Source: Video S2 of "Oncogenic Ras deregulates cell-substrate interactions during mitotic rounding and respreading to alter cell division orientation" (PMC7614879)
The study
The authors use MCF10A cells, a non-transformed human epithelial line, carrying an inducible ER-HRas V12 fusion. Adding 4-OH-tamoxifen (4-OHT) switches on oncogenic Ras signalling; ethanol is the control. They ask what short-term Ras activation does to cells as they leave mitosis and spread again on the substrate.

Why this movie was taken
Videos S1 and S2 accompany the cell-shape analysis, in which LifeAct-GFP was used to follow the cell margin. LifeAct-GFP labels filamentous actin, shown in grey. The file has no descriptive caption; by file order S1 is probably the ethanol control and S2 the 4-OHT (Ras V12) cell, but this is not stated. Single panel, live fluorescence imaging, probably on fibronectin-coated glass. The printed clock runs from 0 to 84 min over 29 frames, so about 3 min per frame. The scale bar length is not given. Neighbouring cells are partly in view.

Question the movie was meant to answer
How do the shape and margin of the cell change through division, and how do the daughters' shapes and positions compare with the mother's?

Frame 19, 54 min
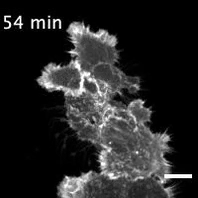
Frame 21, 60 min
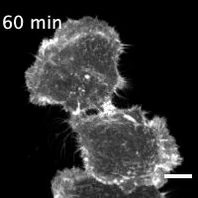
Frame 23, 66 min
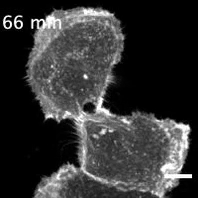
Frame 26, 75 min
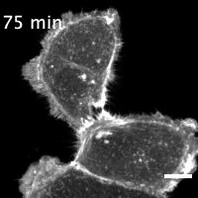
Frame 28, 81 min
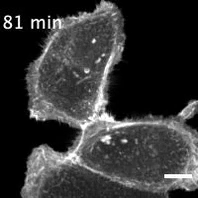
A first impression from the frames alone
A bright actin punctum stays almost fixed to the substrate for about 20 min, and the 78 min ring appears at that same position. Seen: a bright spot is present at 57 min and holds its position to within roughly a tenth of a scale bar through 60, 63, 66, 69, 72, 75 and 78 min. Over the same period the upper daughter changes outline, shrinks and respreads. At 78 min a small ring with a dim centre occupies this spot; it is a crescent at 81 min, slightly displaced, and only compact puncta remain at 84 min. The notes treat the puncta and ring as probable vesicles and do not record this fixed position. Known: macropinosomes usually move inward and mature within minutes, whereas podosomes, ventral actin rosettes and frustrated endocytic sites stay anchored to the substrate. Inference: this may be a substrate-anchored ventral actin structure that opens into a rosette, rather than a travelling vesicle. Oncogenic signalling is a plausible driver, but no control addresses this. A stalled vesicle or LifeAct aggregate remains possible.

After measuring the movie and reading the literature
Long-lived actin spot that briefly looks ring-shaped
One bright actin spot really does linger near one place in a newly divided Ras-activated cell and looks like a ring in one frame, but spots in the control movie's upper daughter stay even stiller, so nothing here shows a special structure anchored to the surface.

What cannot be tested comes first. Whether the spot sits on the ventral membrane, whether it has a lumen, and whether Ras causes it all need depth, a membrane or fluid marker, and many cells. None is available: there is one spot, in one of two daughters of one Ras cell, and one control cell. Two ring measures failed on the visible ring, so ring frequency was not compared.

What is seen: the upper daughter carries one conspicuous actin spot in all eight frames from 20 to 27. It moves less than about 2 pixels per frame, and a random point would land near an equally bright blob at most 2.4% of the time per frame. At frame 27 the centre dims to 144 inside a rim of 182, against 252 a frame earlier, and the eye sees a small ring. That ring is weak: its closed-ring depth is 7 grey levels, below what ordinary texture often reaches. At frame 28 a crescent lies about 5 pixels away; then identity is lost.

'Fixed' is too strong. The spot creeps leftward by nearly 4 pixels, about 0.15 of a scale bar, while off-cell debris holds its horizontal position within 0.4 pixel.

Nor is stillness special. In the control's upper daughter, six of six tracks of at least five frames are stiller than the target, as are five of five other tracks of at least four frames in the same Ras daughter. Against this, the tracker favours slow spots, and several spots in the two mothers and one in the lower Ras daughter moved more. So stillness is common in these two upper daughters, not a rule. Supplementary Figure S1A shows puncta in control, Ras and MEK-inhibited cells, and identifies S1 as control and S2 as Ras.

I infer a slow LifeAct-positive vesicle or small cluster, at about 60%. The nearest paper opened describes actin-coated young macropinosomes held in a cortical mesh, though such coats are usually brief, which counts against a single vesicle. Published ventral rosettes expand and vanish in minutes, unlike this; long-lived invadopodia are not excluded by lifetime.

One lead remains: just before the spot appears, bright lobe margins meet at the same place, a brightness found in 1.1% of cell pixels. Colliding ruffles make macropinosomes in macrophages. It is one event.

The searched passages of the paper do not mention the puncta. Figure S1A stops before the spot and, by eye, spaces what look like consecutive frames 6 minutes apart, so the duration is uncertain two-fold.

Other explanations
1. Substrate-anchored ventral structure (podosome, invadopodium, rosette), about 12%. The needed test, depth or TIRF, cannot be run. For: slow lateral motion; ring-like look at f27. Against: creep while debris is still in x; 11 of 11 other daughter tracks (6 control tracks of >=5 frames, 5 same-cell tracks of >=4) are stiller, so its stillness is not distinctive; published ventral rosettes expand as waves and disassemble in minutes. Classical invadopodia can last >1 h, so lifetime alone does not exclude them. 
2. LifeAct/actin aggregate or remnant of merged lobes, with a dimmed centre or a second vesicle giving the ring, about 20%. For: appears at a lobe junction; saturated; lobed at f26; ring not above texture. Against: ring centre agrees with the spot to about 1.5 px. 
3. Different objects at each time: about 5% for f20-27; about 40% for the f27-f28 link. 
4. Drift, repeated frame or codec artefact, about 3%: debris and frame differences argue against.

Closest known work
Nearest opened: PMC8590015 (passages): Lifeact-coated new macropinosomes trapped in an actin mesh near the membrane that then escape the coat. Same: possible actin-ringed body held in place. Differs: RPE1 cells; short phase (~40 s Phafin2), no division. What is left as new is only that one such body lingers for about 8 frames in a post-mitotic daughter, and its identity is unproved. 
PMC8355319 (passages): most macropinosomes form by collision of adjacent ruffles; compare the lobe junction at f19; macrophages. 
PMC4370635 (passages): ventral rosettes in MDA-MB-231 expand as waves and vanish in minutes; also endosomal cortactin puncta. 
PMC4453128 (abstract only): oncogenic Ras raises macropinocytosis. 
PMC7063569 (abstract only): same cell system; abstract does not mention puncta.

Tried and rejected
Drift in x: rejected with off-cell debris (debris y reads vary up to 1.0 px). Repeated frames: rejected. Random re-linking: rejected for f20-27. Block matching around the spot to separate cell-fixed from substrate-fixed gave incoherent vectors, so that question stays open. Two ring measures failed their positive control: the annulus matcher missed the f27 ring and the closed-ring score gave it 7, while 85 of 420 blob-frames in six regions passed the cut of 10. No ring frequency is claimed. A first S1 box cut off the puncta and was redone. The looser follower hops between neighbouring S1 puncta, so the stricter tracks are used.

